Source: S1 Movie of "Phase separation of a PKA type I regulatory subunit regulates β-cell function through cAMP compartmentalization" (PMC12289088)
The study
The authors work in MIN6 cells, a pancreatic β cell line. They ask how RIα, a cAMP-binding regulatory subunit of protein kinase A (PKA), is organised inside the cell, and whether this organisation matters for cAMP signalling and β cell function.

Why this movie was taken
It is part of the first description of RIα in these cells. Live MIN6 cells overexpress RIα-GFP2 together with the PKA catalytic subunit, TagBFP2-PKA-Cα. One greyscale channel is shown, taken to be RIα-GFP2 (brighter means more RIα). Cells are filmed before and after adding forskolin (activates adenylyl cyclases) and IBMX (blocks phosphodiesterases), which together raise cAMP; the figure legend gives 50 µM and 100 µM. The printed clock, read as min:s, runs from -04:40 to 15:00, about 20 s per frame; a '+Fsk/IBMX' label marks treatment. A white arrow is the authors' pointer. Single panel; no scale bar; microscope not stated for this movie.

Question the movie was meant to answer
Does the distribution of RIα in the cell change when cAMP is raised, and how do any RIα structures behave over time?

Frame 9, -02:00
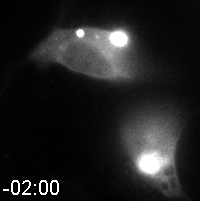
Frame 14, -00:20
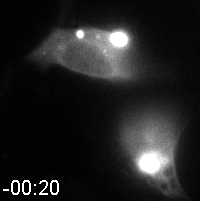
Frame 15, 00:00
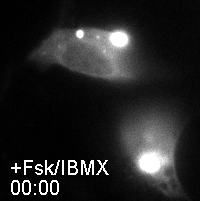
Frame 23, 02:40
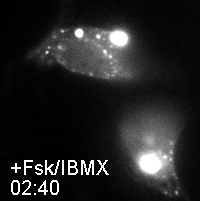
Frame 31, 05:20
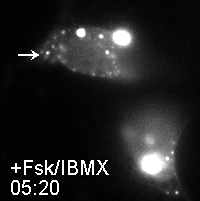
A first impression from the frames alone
RIα shifts from diffuse cytoplasm into many clusters after a short lag, at a similar time in two cells. Seen: the cluster pattern is sparse through 00:00 and 00:20, one cluster is distinct at 00:40, and many are present in both cells by 01:20 to 02:00. The upper cell's cytoplasm dims over the same minutes. Known: forskolin plus IBMX raises cAMP, and cAMP promotes RIα condensates in other cells. Inference: the lag followed by a fast burst looks like crossing a threshold (drug entry, cAMP build-up, Cα release, then nucleation) rather than steady graded recruitment. The existence of a threshold in β cells is worth quantifying, because insulin-regulating cAMP signals are pulsatile and would be read out nonlinearly.

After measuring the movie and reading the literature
RIα clusters appear one minute after cAMP rises
About a minute after drugs that raise cAMP were added, a PKA subunit spread through two insulin-producing cells (2 of 2 filmed) gathered into many small clusters; the delay is real in this movie, but nothing measured here shows that it marks a cAMP threshold.

RIα, a PKA subunit, can leave the diffuse cytoplasm and form droplets when cAMP rises. The first reader saw this after a short lag in two cells and suggested a threshold. That threshold cannot be tested with these files: there is no cAMP sensor, dose series, vehicle movie or second wild-type movie.

The event itself is real, in 2 of 2 cells of one movie. High-contrast spots numbered 0 and 0 through 00:40, 4 and 5 by 01:00-01:20, and 18 and 7 by 02:00-02:40. Followed spots stayed within about two baseline SDs of zero until 00:40. At 01:20, 8 of 22 spots in the upper cell and 8 of 9 in the lower exceeded their own noise. Half-rise came at 1.63 and 1.16 min, so the starts are close but the lower cell finishes sooner; this is one pair of cells. In the upper tip the cytoplasm floor fell 14%, the nucleus 3% and the local mean 5%. Material moved into clusters, but conservation is not shown. Weak maxima before drug mean that some clusters may be grown rather than new.

Edge sharpness argues against refocusing. The Y122A control, 1 of 1 movie, shows no step in spot number, and injected spots are recovered; its integrated signal drifts up slowly, partly before drug.

What the lag means is inference. Growth starting at once is rejected in both cells. A four-step graded cascade fits the upper cell at least as well as a dead time, but the lower cell clearly prefers the dead time, which counts against the ordinary reading. Against a threshold, upper-cell onsets are staggered over more than a minute, and the authors' count in five cells after forskolin alone rises without visible lag (Reviewer Fig 9), with a different drug and metric. Mixing, drug entry, cAMP build-up, detection and uncertain time zero could each contribute.

The paper already reports the main event. Fig 1D is this upper cell, empty at 0 s and filled at +80 s, with counts from 22 cells; Reviewer Fig 11 shows PKA-C in the same puncta. The text gives release from PKA-C inhibition as mechanism. The nearest other opened paper reports the same drug effect for RIβ. Left over are the lag and the difference between two cells, neither discussed in what I read.

Conclusion: correct observation, known result, mechanism of the delay untested. Imaging cAMP and RIα together at 1-2 s with graded forskolin would decide it.

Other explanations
1) Threshold in cAMP or free RIα. For: near zero to 00:40 in 2 of 2 cells; lower cell favours a sharp lag; in vitro saturation curves exist (S3D legend). Against: staggered onsets and cascade fit in the upper cell; the authors' puncta trace after Fsk alone, n=5 cells, rises with no visible lag to about 1.4x within about 1 min (Reviewer Fig 9), though drug and metric differ and its baseline was creeping up. ~15%.
2) Drug mixing or clock offset. For: addition method and exact moment not found in Methods. Against: same-dish cells differ by about 0.5 min in t50, which bulk offset alone does not give. Cannot cause the burst unless drug acts. Sole cause of the lag ~20%; contributor ~60%.
3) Detection limit: small clusters present earlier but invisible. For: weak maxima before drug. Not excludable; contributor ~50%.
4) Focus change. Against: edges stable, 2 of 2 cells, not in Y122A. The small dip at 00:20 leaves ~4%.
5) Bleaching or rescaling. Against: background steady, nucleus -3% against floor -14%. <3%.

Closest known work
PMC12289088 (source, opened): same cell and same burst. Left over: the 40-60 s lag and the about 0.5 min difference between one cell pair.
PMC12369641 (opened): nearest other paper; Fsk/IBMX induces RIβ puncta in HEK293T with Cα, coalescing on the minute scale. Other isoform; no lag or threshold in passages read.
PMC7812035 (opened): commentary on Zhang et al. 2020: cAMP promotes RIα LLPS, C subunit co-separates. No β-cell kinetics.
PMC10491619 (opened): cAMP-induced nuclear EPAC1 condensates; different effector.
Zhang 2020 and Hardy primary papers were not found by search and not opened, so absence of lag data there is unknown.

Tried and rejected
Misplaced boxes, redone. Low-threshold counts gave no burst because texture gives maxima at baseline; higher thresholds used, then confirmed at two selection levels. First mask lost the brightest spots. The arrow, drawn from frame 24, could enter the normalisation and tip mean; those numbers are replaced by a check. Lower-cell depletion rejected. Focus shift not supported. Spot selection uses post-drug frames, which favours rising spots; the counts in a check do not follow selected spots.

